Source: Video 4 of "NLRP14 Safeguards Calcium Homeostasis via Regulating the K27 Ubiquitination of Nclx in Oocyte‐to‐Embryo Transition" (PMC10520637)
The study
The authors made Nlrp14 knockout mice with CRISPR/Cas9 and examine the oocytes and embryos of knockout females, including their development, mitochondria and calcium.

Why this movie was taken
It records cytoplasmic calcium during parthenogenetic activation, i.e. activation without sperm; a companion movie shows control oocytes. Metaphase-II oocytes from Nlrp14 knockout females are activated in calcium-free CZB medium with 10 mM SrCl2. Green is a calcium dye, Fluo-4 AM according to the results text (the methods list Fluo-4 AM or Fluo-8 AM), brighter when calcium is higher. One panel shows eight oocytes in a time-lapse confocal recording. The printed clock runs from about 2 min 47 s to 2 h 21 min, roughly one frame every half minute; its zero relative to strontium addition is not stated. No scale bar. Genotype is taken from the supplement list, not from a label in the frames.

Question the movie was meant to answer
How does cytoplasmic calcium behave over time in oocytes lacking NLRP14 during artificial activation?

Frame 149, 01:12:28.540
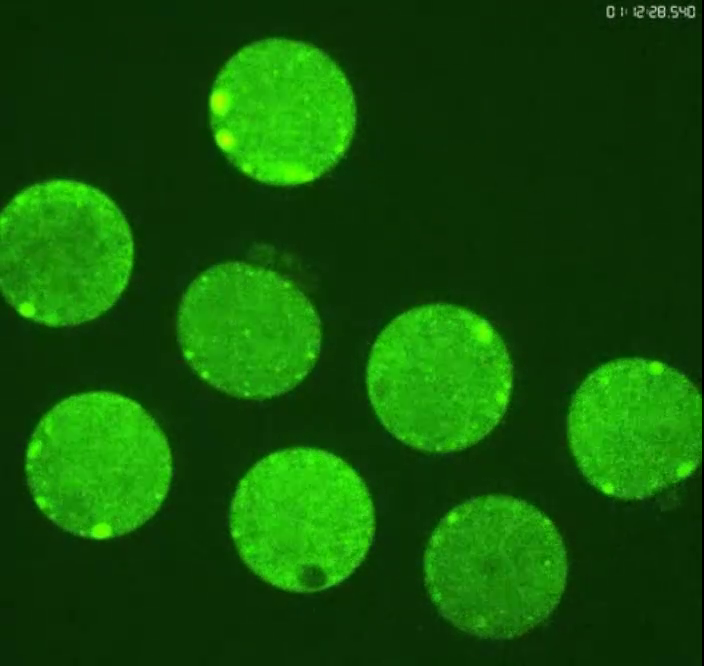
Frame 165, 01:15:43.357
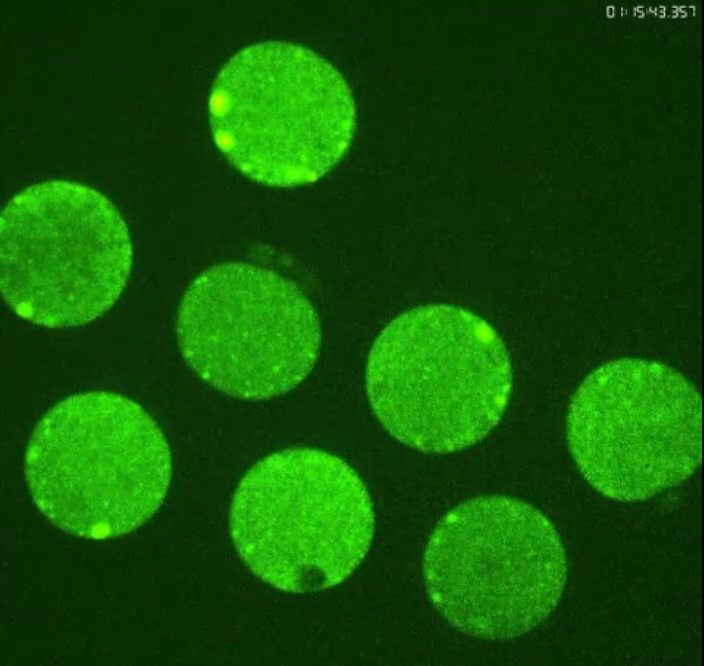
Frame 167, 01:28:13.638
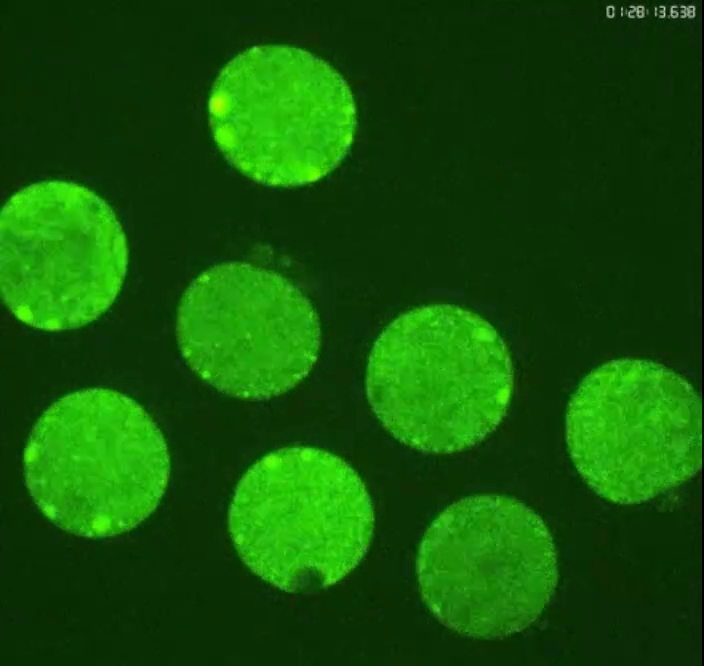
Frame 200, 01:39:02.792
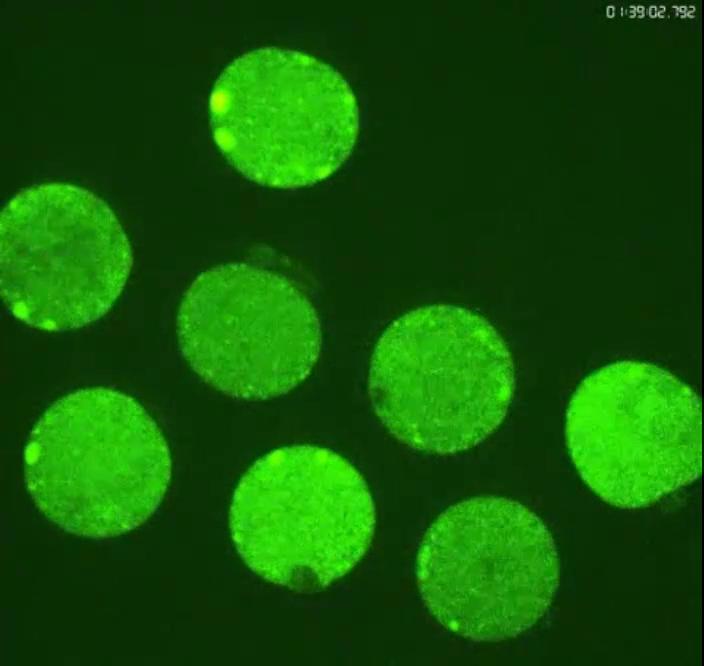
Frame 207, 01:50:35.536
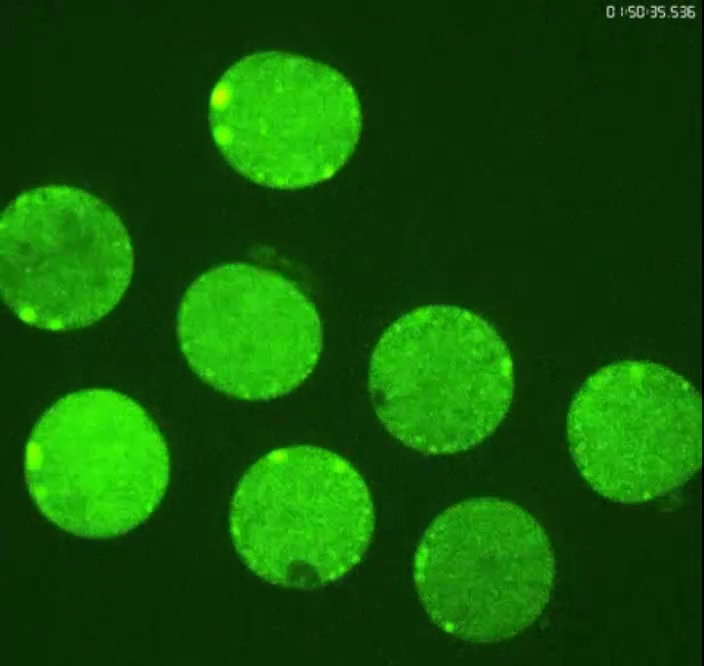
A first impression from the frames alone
Renewed rises are square: abrupt on, slow sag, abrupt off, as if calcium switches between two stable levels. Seen: the first responder steps up by 1:06:20, holds about four minutes and drops by 1:10:45. The egg between the central egg and the second responder rises by 1:57:49, sags, then drops between 2:00:33 and 2:01:08. The second responder drops by 2:02:14 and the large-spot egg by 1:53:54. Each of these edges fits in about one sampling interval, while the high state lasts minutes. Inference: IP3-receptor feedback may create a high state that ends when release falls below a threshold, so the defect could be in leaving the high state rather than in the speed of clearance once release stops. Half-minute sampling and a compressed display could sharpen the edges.

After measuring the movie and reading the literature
Flat-topped calcium rises are ordinary, perhaps longer
The abrupt-on, sagging, abrupt-off calcium rises in eggs lacking NLRP14 are real, but control eggs make rises of the same shape, so the shape is not the defect; the mutant rises may last longer, though one control recording has early rises just as long.

What cannot be tested here: whether the egg has two stable calcium states, and whether release or clearance sets the length of a rise. That needs faster sampling and a release block or strontium removal.

Mouse eggs in strontium medium release stored calcium in repeated spikes. The first reader saw square late rises in eggs lacking maternal NLRP14 and proposed a switch between two levels that the mutant is slow to leave.

The edges are real. Samples are 33 s apart with five gaps of 11-12.5 min. Edges stand about 9-34 SD above jitter while the other eggs barely move in the median. Only 4 rises in 4 of 8 eggs are fully recorded; in 4 of 4 the onset fits one sample and the steepest fall comes late, unlike exponential decay. In 1 of 4 the largest one-sample fall is only 19% of amplitude, so "abrupt off" is uneven.

Two stable levels are not supported: tops sag by 21-62%, levels differ between events, one egg falls over several samples, and 2 of 8 eggs end on a slow decline without a recorded step.

The form is not specific to the mutant. Control movies 3 (6 of 6 eggs) and 9 (9 of 10) and both Uhrf1 movies (17 of 18) show it. One half of the reader's refutation condition, same form in controls, is therefore met.

Duration is less clear. Complete knockout rises last 3.3-4.9 min against 1.5-3.4 in control movie 3, and the difference holds at matched clock time (exact egg-permutation p=0.0017, 7 vs 6 eggs). But knockout eggs start late, so these are early rises in each series, and second rises in control movie 9 last about 2.5-5.3 min. With one movie per genotype this is a lead, not a result.

The paper's text says knockout eggs had high calcium and no oscillations, yet Figure 4G plots a flat-topped rise ending sharply and a second sagging rise in mNull #1, and a shouldered spike in mNull #2. Figure S5 goes the other way: 2 of 2 hybrid eggs with knockout cytoplasm show only a smooth hump. The nearest outside work uses the same preparation with channel and pump blockers, and a review says how each egg spike ends is not clear.

Verdict: edges confirmed, two levels not supported, shape ordinary and already plotted. A longer duration remains possible but may reflect the order of the rise or the session.

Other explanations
1. Mutant-specific bistability or failed exit: about 5%. For: late fast fall, longer rises. Against: same form in controls; sag; unequal levels; slow falls; hybrid eggs with knockout cytoplasm show no such rises in Figure S5.
2. Longer rises only because knockout eggs start late and are still early in their spike series: about 40% for the duration difference. For: early control-9 rises are as long. Against: second rises in control 3 are short (about 2.2-2.75 min in the five eggs listed for it).
3. Slower clearance (low NCLX or ATP): about 20% for the duration difference. For: the paper's mitochondrial data; slow late declines in two eggs. Against: similar relative final drop, though 33 s sampling cannot compare fast rates.
4. Delayed ending of release without bistability: about 15% for the duration difference; fits a long top with a similar drop, untested.
5. Session, age or temperature: about 20%, not excluded with one movie per genotype.
6. Sampling or display sharpening: contributes to squareness (edges known only to about 33 s) but cannot make a plateau of 6-9 samples. Display curve unknown.
7. Focus, gain, splice: excluded for gap-free edges; edges across the gaps are unusable.
8. Dye saturation flattening tops: not excluded; movies 9-11 clip at about 222 in many late rises.

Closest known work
Nearest: PMC10520637 (source, opened): Figure 4G plots flat-topped and renewed rises, 2 of 2 mNull traces with an abrupt fall, while the text says no oscillations. Left as new: only the measurement of rise duration, which is not secure.
PMC7429721 (opened, passages): same strontium medium, Fluo-4 AM, two frames per minute in mouse oocytes; 10 uM thapsigargin keeps calcium high and the oocytes die. Drug-induced, no plateau analysis in the passages read.
PMC10741559 (opened, section 4): review stating that it is not clear how each calcium increase in eggs is terminated and that the first mouse spike is longer, with small spikes on top. Same question; no NLRP14.
PMC5891639 and PMC7846092 (opened, passages): strontium oscillations and IP3 or ATP sensitivity in mouse eggs; no plateau-duration result in the passages read.
PMC6423007 and PMC10754276: search listing only.

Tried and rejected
Global focus or gain change; pixel saturation in movie 4; single-exponential decay; two fixed levels. Duration as a clear genotype effect: weakened by order matching with control movie 9. Left out of the duration test because they begin in or at the end of a gap: first responder 1:28:13 (high at least 2.8 min) and about 2:18 (seen high at least 1.1 min, possibly ordinary in length), and the egg at y 328, x 248 at 1:50:35 (high at least 3.3 min). The first automated detector counted some false events in movies 9-11 (durations of 0.3 min), so movie 9 was re-measured with stricter limits (45 rises) and movies 10-11 are judged from plotted traces. Mitochondrial movies were not opened.

